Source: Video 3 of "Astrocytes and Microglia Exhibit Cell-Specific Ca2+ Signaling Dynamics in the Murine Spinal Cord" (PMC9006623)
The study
The authors express the calcium sensor GCaMP3 in either astrocytes or microglia of adult mice and record spontaneous calcium signals by two-photon microscopy, in acute spinal cord slices (ex vivo) and through a chronic window in anaesthetised mice (in vivo).

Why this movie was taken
It is one of the slice recordings. The printed label reads "Microglia GM ex vivo (d0)": microglia in gray matter, from the dorsal horn of a 250 µm longitudinal slice perfused with carbogenated artificial cerebrospinal fluid. Mice are CX3CR1-CreERT2 x GCaMP3 reporter, given tamoxifen at 10 weeks and imaged about 2 weeks later. No stimulus or drug is described. Single panel, one channel: GCaMP3 fluorescence, which rises with cytosolic calcium and also shows the cell shape, in false colour (dark blue apparently low, through green to yellow-white high). The printed clock runs from 00:00 to 03:37 min over 125 frames, about 1.75 s apart. Scale bar 20 µm.

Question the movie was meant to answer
What do gray matter microglia look like in an acute slice, and does their calcium signal change spontaneously, where and how often?

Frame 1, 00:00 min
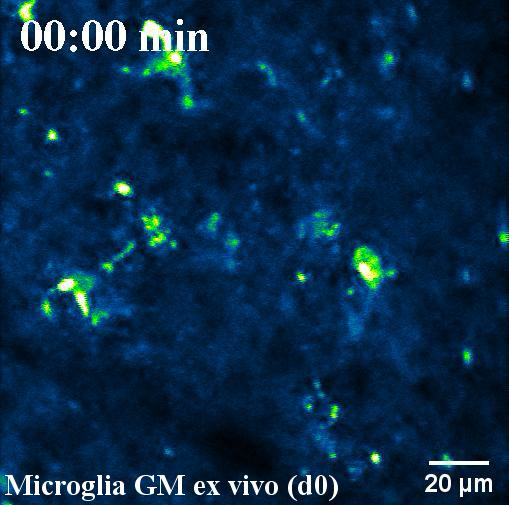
Microglia, the resident immune cells of the dorsal horn, normally hold a small soma in place and sweep fine branches through the surrounding gray matter. They detect ATP and other damage or activity signals, largely through purinergic receptors. From other work their cytosolic calcium rarely fluctuates at rest (PMC5713335), rising when stores release it or channels admit it. Here they carry GCaMP3, and the recording asks whether calcium rises without an added stimulus, and whether in somata or processes. Cutting the slice is itself an injury, so "spontaneous" activity may include a response to released ATP.

At the start, only a few cells are recognisable. One at the upper left sends short branches from an angular body: one ends in a swelling about 15 µm away, another curves up to a broad lobe that is near saturation. A cell at the lower left has short, thick, bright branches, and a compact soma, roughly 10 by 15 µm, sits right of centre with only faint extensions. Fine arbors are mostly missing, although most microglia in spinal slices are ramified (PMC2857828); dim resting GCaMP3 and a thin optical section would hide them, and retraction after slicing is possible. The scattered bright spots are probably cut-through processes, perhaps also autofluorescent granules. One frame cannot separate high calcium from abundant sensor or autofluorescence; only change over time can.

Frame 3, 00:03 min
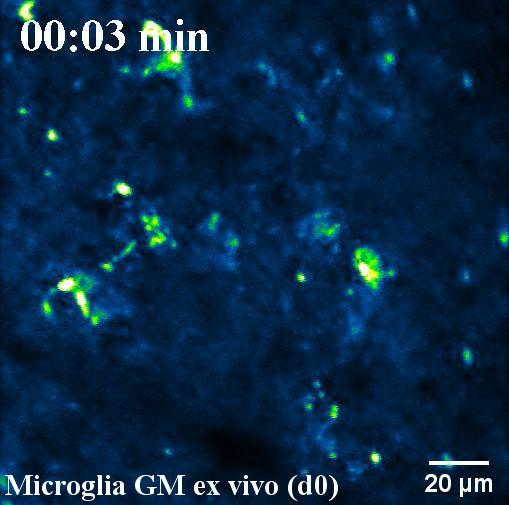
Most microglia keep their calcium steady over these three seconds: the lower-left cell, the compact soma right of centre and the isolated spots hold their GCaMP3 signal, apart from a slight dimming shared by the whole field. Their brightness is more likely a standing level, set by sensor content, resting calcium or autofluorescence, although the whitest regions are near the top of the display scale and could hide a small rise.

The upper-left cell is the possible exception. The lobe at the end of its upper branch is still near saturation, but patches of its core start to fall below the top of the scale by 00:03. That could be the late part of a calcium event already under way when recording began; a continued fall over the next seconds would support this.

The cells' shapes are unchanged, which says little about motility. In spinal slices microglial processes move at about 1 µm per minute (PMC2857828), roughly 0.05 µm in this time, too little to see.

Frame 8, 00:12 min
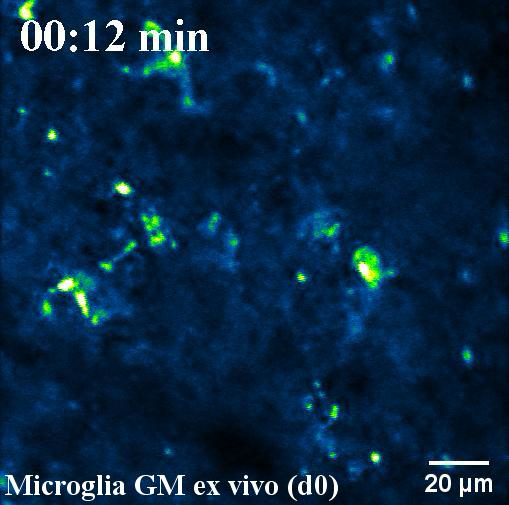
The upper-left microglia ends a calcium event in its upper branch. The lobe at the branch tip, near saturation at 00:03, loses much of its GCaMP3 signal by 00:07, partly recovers at 00:08–00:10 and is falling again at 00:12, with its outline and stalk kept in place. A rebound within seconds in one compartment fits two calcium pulses from stores or channels much better than slow drift or bleaching. The onset is not seen, so neither the trigger nor the full duration is known; slicing or the start of laser scanning could have contributed.

The cell's angular body and the swelling on its descending branch dim more gently over the same seconds. Part of that is a fall shared by the whole field, and part may be calcium declining elsewhere in this cell.

The lower-left cell, the cluster beside it, the isolated spots and the compact soma right of centre show no matching change, so the event stays within one cell as far as this plane shows. The somata and main branches hold their positions.

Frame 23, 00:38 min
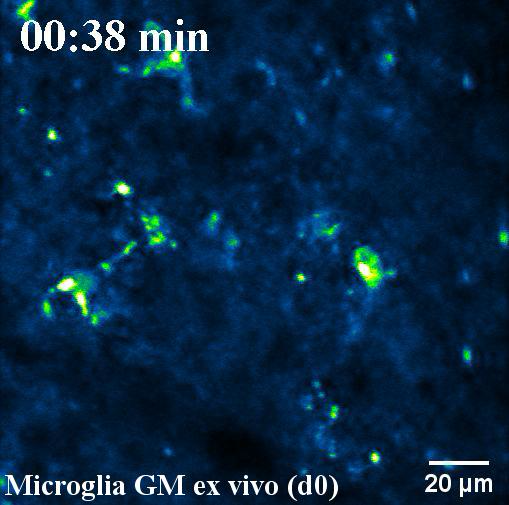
The microglia become quieter: the upper-left cell's lobe reaches a moderate level by about 00:14 and then stays nearly flat, so its calcium has largely been cleared, and no new large transient appears in any soma or branch up to 00:38. This stretch is long enough to have caught many events lasting several seconds, so activity in this plane is at least infrequent. One small dim spot by the lower edge brightens for about two frames near 00:27, too weak and brief to call.

The clearest change is in shape. The bright process crossing the upper-left corner loses signal between about 00:17 and 00:26 and thins from a thick curve into a finer, hooked form. Retraction or reorientation would do this, and a calcium fall may add to it, since shape and brightness change together. The faint tip beyond the upper-left cell's swelling also shifts its angle. The tissue itself does not move sideways, so these look like local process movements, such as surveying microglia make, although motion through the focal plane cannot be excluded.

The compact soma right of centre keeps a rim around a dimmer interior, probably the nucleus, from which GCaMP3 is largely excluded.

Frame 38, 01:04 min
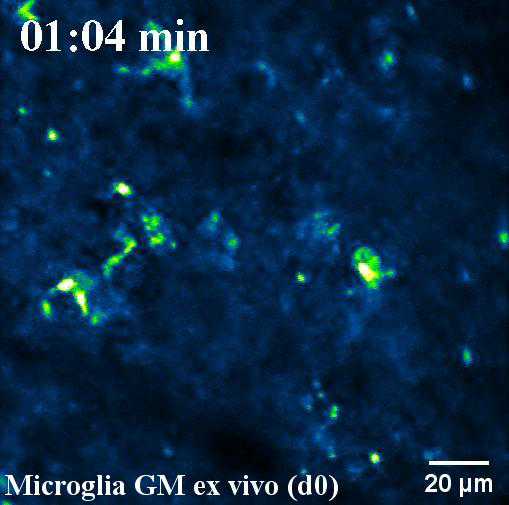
A microglial process now shows a clear, local calcium rise in the neighbourhood of the lower-left cell. The thin process lying between that cell and the neighbouring cluster was beaded and fairly dim until 01:01. By 01:04 GCaMP3 is brighter along most of its roughly 15 µm, most strongly at the end nearest the cluster, and a faint patch beside that far end has brightened too. The rise takes only about three seconds, which suits calcium far better than slow drift. The end nearer the lower-left cell has barely changed, so the rise appears to start distally.

In the preceding seconds the process changed more slowly, its middle brightening while the bead nearest the lower-left cell faded, so some movement or focus change in the branch preceded the event.

The cluster a few micrometres away, the isolated spot above and the dimmer part of the lower-left soma hold steady, so a general focus shift is unlikely. A decay with shape preserved would further favour calcium. The signal probably reflects store release or channel entry in this branch, perhaps triggered by local ATP, but nothing here identifies the source. Other cells show no comparable rise, including the compact soma right of centre.

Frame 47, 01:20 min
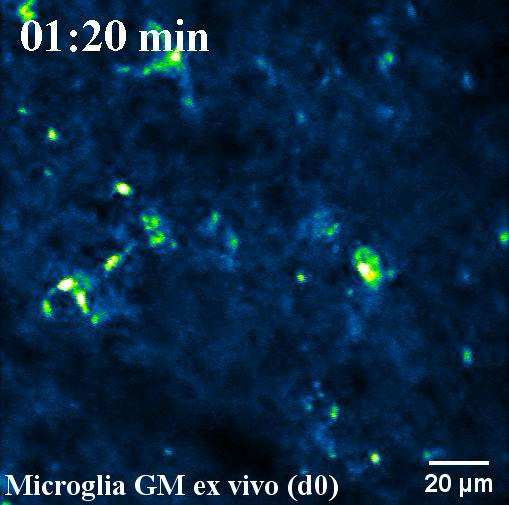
The microglial process completes a local calcium transient that runs along the branch toward the lower-left cell. GCaMP3 peaks at the far end and in the adjoining patch at about 01:06, but at the near end only at about 01:08–01:10. The half-rise is delayed by about two seconds over 10 µm, or several micrometres per second, which is only a rough figure at this frame rate. Calcium-induced release from stores or regenerative entry could carry it; diffusion alone is a weaker candidate.

The far end falls halfway by about 01:11, while the middle and near segment stay high and a short stretch there is still bright at 01:20. GCaMP3 itself releases calcium with a half-time near half a second at room temperature (PMC4630588), so this uneven decay probably reflects calcium: slower clearance by pumps, or continued release, in the proximal segment. A small shift of that swelling into focus could add to it. The path stays in place as it dims, which supports calcium over the process moving through the plane.

The rise stops a few micrometres short of the lower-left soma, whose dimmer, unsaturated part does not change; the adjacent cluster and other cells stay steady. The event is thus confined to one branch and its adjoining patch.

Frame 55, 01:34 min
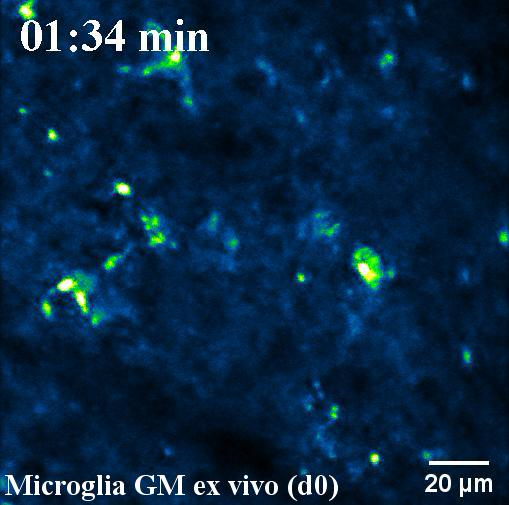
The microglial branch finishes clearing its calcium. The segment nearer the lower-left cell, the last part still bright, loses its near-saturated GCaMP3 core mostly by about 01:27 and then stays at a moderate level. The far half of the branch remains a faint thread on the same path, dimmer than before the event. That late fall supports slower local recovery, perhaps from continued entry or release, or fewer pumps in this swelling; the overshoot at the far end suggests the branch also shifted slightly. From onset near 01:02, the event spans roughly 25 s.

No second transient starts in this branch, and the lower-left soma, the adjacent cluster, the compact soma right of centre and the upper-left cell hold steady. Calcium events in this plane so far are sparse and confined to processes.

Process movement, by contrast, is continuous. The process crossing the upper-left corner draws together from a branched, hooked form into a compact, brighter blob, and a fine tip near the lower right edge brightens slowly as it reaches a micrometre or two further out. The field has no sideways drift, so these are probably surveying processes extending and withdrawing, with no abrupt calcium rise accompanying them. In vivo work likewise finds resting process motion without detectable calcium fluctuations (PMC5713335).

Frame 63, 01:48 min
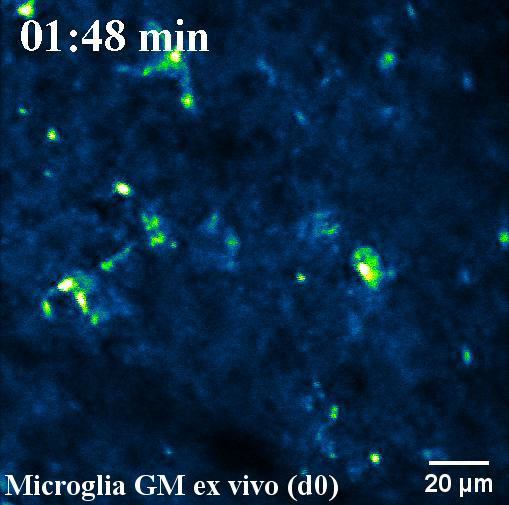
Another microglial process may be starting a calcium rise, now at a second site in the upper-left cell. The swelling at the end of its descending branch, about 15 µm from the cell body, stays dim and steady until 01:47, then brightens sharply in the last frame, within about two seconds. The branch leading to it and the cell body do not brighten, and the tip of the cell's other branch dims slightly, so a general focus change is a poor explanation. A swelling has little volume, so a brief store release or channel opening there could raise calcium quickly without reaching the soma. One frame cannot exclude a local shift into focus; a decay over the next several seconds would support calcium.

The upper lobe of the same cell, which was active at the start, stays quiet, so the two sites need not fire together. The branch that fired beside the lower-left cell stays dimmer than at its peak; its near bead has regained some GCaMP3 signal slowly while the far half remains a thread, which fits slight movement better than a new transient. The compact soma and other cells remain quiet.

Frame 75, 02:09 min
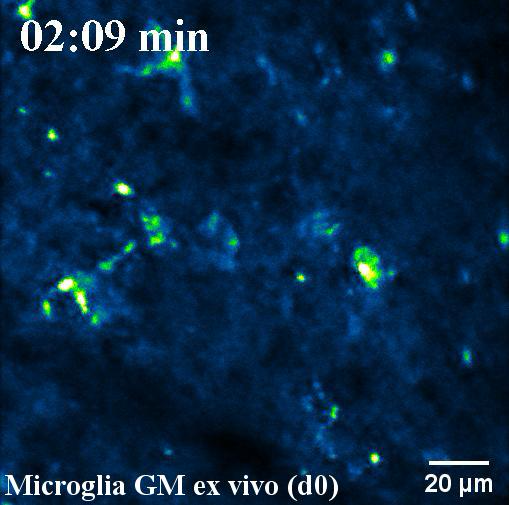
Microglial processes fire three brief, local calcium transients in this interval. The swelling on the upper-left cell's descending branch peaks at about 01:50 and recovers by 01:55, roughly 6 s at half height. The branch leading to it brightens weakly one to two frames later, so some calcium probably spreads a short way toward the soma, which itself does not respond.

An isolated small profile at the upper right starts to brighten at 02:02, reaches saturation at 02:04–02:06 and is nearly back by 02:09, about 5 s at half height. Its position stays fixed, and it rises and falls as cleanly as the swelling did, so it counts as a transient in a process or small cell part whose parent lies out of plane. At 02:04–02:06 the upper-left cell's lobe also flashes, keeping its outline, and recovers by 02:08. The two sites are about 80 µm apart with nothing visible between them and steady structures elsewhere, so a focus jump is unlikely; a shared trigger or chance could explain the timing.

These short events recover faster than the first branch, perhaps because less calcium entered or small compartments clear quickly. In that branch a far bead brightens gradually from about 01:50, which fits slow process movement better than a transient. The compact soma stays quiet.

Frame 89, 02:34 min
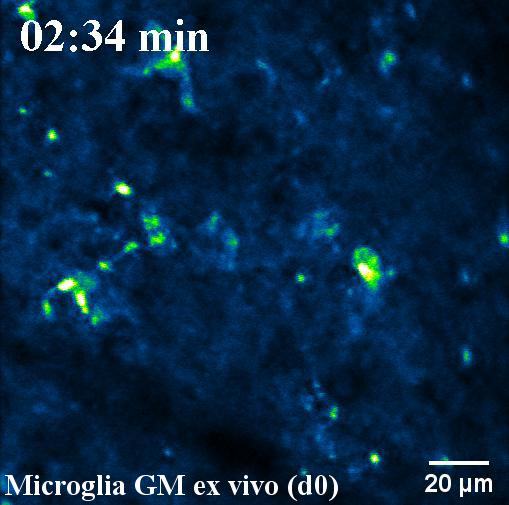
The microglia return to quiet for these 25 seconds: no process shows a new calcium rise and recovery, and no soma flares. The upper-left cell's swelling and lobe and the isolated profile at the upper right all stay low after their transients, so none of them fires repeatedly at short intervals.

What changes is slow and local, as expected of moving processes. In the branch that fired beside the lower-left cell, the far bead gains a little more GCaMP3 signal until about 02:20 and then holds, which weakens the idea of a second small calcium rise and favours a shift of the process or a standing swelling. The segment nearer the lower-left cell shrinks from a short streak to a compact bead, with a faint thread still joining the two.

The upper-left cell's side branch keeps losing signal at its tip, a steady fade that suggests retraction or a move out of the plane. The fine tip near the lower right edge, which had reached outward earlier, has withdrawn. The lower-left soma and the compact soma hold steady, so the optical section has probably not shifted as a whole. Clear calcium activity so far remains brief and confined to processes.

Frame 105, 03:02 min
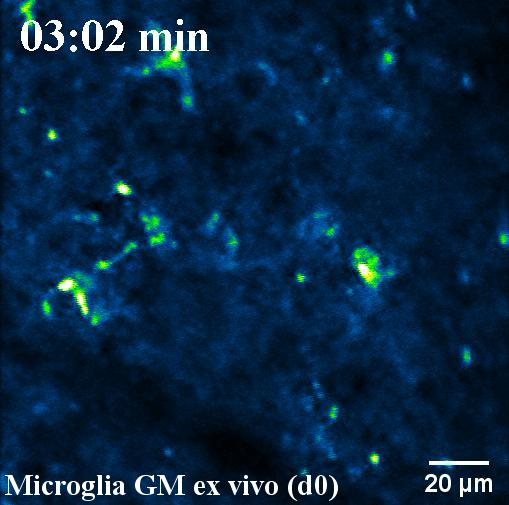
The lower-left microglia's surroundings give one brief calcium-like flash in these 28 seconds. A faint patch about 10 µm beyond its shortest branch rises at about 02:44, is brightest at 02:46 and fades by about 02:49. The speed suits calcium in a fine process or ending, but the signal is weak and shows clearly in only two frames, so it is a candidate. A dim spot by the lower edge also blinks near 02:38, as it did near 00:27 and 01:16; repeated firing of a small ending is possible but unproven. No soma flares, and the upper-left swelling and lobe stay quiet.

Other changes are slow and do not recover. A faint process just left of the cluster has been gaining GCaMP3 signal in a bead at its near end for more than a minute; it is obvious by 02:48, and a second bead further along is distinct by 03:02. The convincing transients rose within a few seconds, so this sustained change fits a process growing, thickening or moving into focus better, though a slow calcium rise in a fine branch is possible.

In the branch that fired earlier, the thread between the two beads becomes more continuous from about 02:48, and the far bead weakens toward 03:02. Such unsynchronised changes in neighbouring processes point to a motile fine arbor lying partly outside the optical section.

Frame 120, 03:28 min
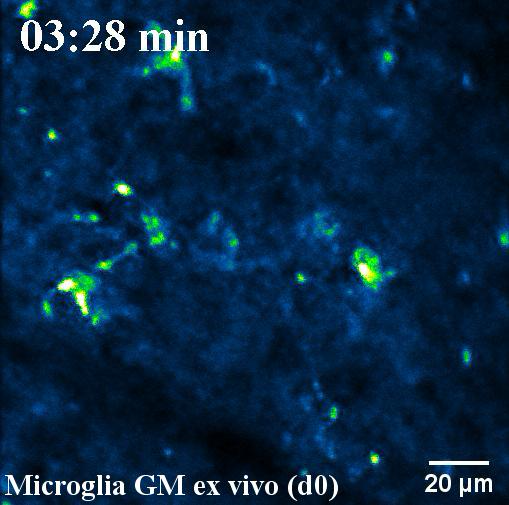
The lower-left microglia probably raises calcium in its soma. The part beside its brightest branches, which held the same level for more than three minutes, gains GCaMP3 signal at about 03:14–03:18, partly relaxes by 03:21 and rises further from about 03:25 to 03:28. A rise within a few seconds and a second peak fit weak, repeated store release or channel entry better than the soma settling into the optical section. The lower branch brightens slightly too, but its core is near saturation. The rise is small and still present at the end of this interval, so a return to baseline is needed to complete the case.

Drift is a weaker explanation than it might seem. The far bead of the branch that fired earlier had already faded by about 03:02, before the soma changed, and dips only slightly during the second peak; it does not mirror the first peak. The second bead of the process left of the cluster keeps brightening slowly, approaching the first, without a flare.

The compact soma right of centre keeps its rim, and the upper-left swelling and lobe stay low. This would be the first visible somatic rise in the recording; the clear earlier events were all in processes.

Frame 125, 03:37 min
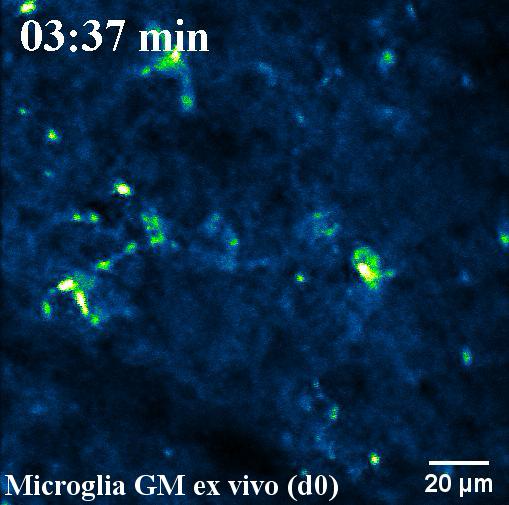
The lower-left microglia's soma returns to its earlier GCaMP3 level, completing a probable weak calcium rise. The part beside its brightest branches peaks near 03:30, drops within about five seconds and is at baseline by 03:35–03:37, while its outline and the bright branches hold. The two-peaked rise from about 03:14 therefore lasts about 20 s, with a recovery such as pumps would produce. A small focus change could contribute, since the far bead of the earlier branch recovers slightly as the soma dims, but the steady soma level before the event and the quick fall favour calcium.

The upper-left swelling and lobe, the compact soma and the upper-right profile stay quiet, and the two beads left of the cluster remain. The process in the upper-left corner has again drawn into a compact blob, so shape change continues to the end.

Over 3.6 minutes, these gray matter microglia show five clear calcium events in processes: one already under way at the start, one of about 25 s and three of roughly 4–8 s, plus a probable weak rise in one soma. None visibly spreads to another cell. Calcium thus changes without an added stimulus, mostly locally in processes; whether slicing injury triggered the events cannot be told here.

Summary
Microglia survey the dorsal horn with fine processes, and their cytosolic calcium rises when stores release it or membrane channels admit it; pumps then clear it. In this slice the upper-left cell began with a near-saturated lobe on its upper branch, which fell from 00:03, rebounded at about 00:10 and was low by 00:14. At about 01:02 a thin process beside the lower-left cell brightened from its far end, peaked there near 01:06 and at its near end two to four seconds later, and recovered unevenly, its last bright segment falling by about 01:27. The upper-left cell's swelling fired at 01:47–01:55. At 02:04–02:06 the upper-left lobe flashed again while an isolated profile about 80 µm away fired (02:02–02:09). The lower-left soma rose weakly in two steps from about 03:14 and recovered by 03:35. No event visibly reached a neighbouring cell. Somata and main branches stayed in place, but some fine processes reshaped, extended or withdrew over tens of seconds. The trigger and calcium source remain unknown; ATP released by slicing is one possibility.

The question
The movie answers partly. In this plane, gray matter microglia appear as compact or angular somata with short, beaded branches and scattered process fragments (00:00, 03:37); fine arbors are mostly hidden or absent, so true branching cannot be judged. Calcium appears to change without an added stimulus, mainly locally in processes: five clear events in 3.6 minutes (00:00–00:14, 01:02–01:27, 01:47–01:55, and two at 02:02–02:09), about 1.4 per minute across the field, with one probable weak somatic rise (03:14–03:35). A flash beside the lower-left cell at 02:44–02:49 is only a candidate. This bias toward processes agrees with hippocampal slices, where single processes fired about five times as often as somata (PMC10791787). Near-saturated regions, dim processes and axial focus changes could hide or mimic events, neighbouring frames seem lightly averaged in time, and one slice cannot give a population rate.

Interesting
First, the branch beside the lower-left cell rose at its far end first, by about two seconds over 10 µm, yet recovered last near the soma, where half-height lasted about 17 s against 7 s at the far end. A regenerative wave may run inward and stall in a segment with different stores or pumps. Confidence is moderate, since slight movement could contribute. Faster volumetric imaging with a calcium-insensitive marker, then blocking SERCA store pumps, would test this.

Second, the upper-left cell's lobe and swelling fired at different times, so one cell may hold independent calcium compartments; yet the lobe's flash at 02:04 coincided with an isolated profile 80 µm away. A shared extracellular signal could do that, but one coincidence may be chance. Confidence is moderate for the compartments, low for the shared trigger. Longer recordings with purinergic blockers would help.

Third, processes changed shape without abrupt calcium rises: one at the upper-left corner repeatedly thinned and compacted, and two beads about 5 µm apart, left of the cluster, brightened slowly for over a minute and remained at 03:37. Lateral drift was negligible, but movement through the focal plane is possible. Confidence is moderate for motility, low for the beads' cause. Z-stacks with a structural marker would separate these.

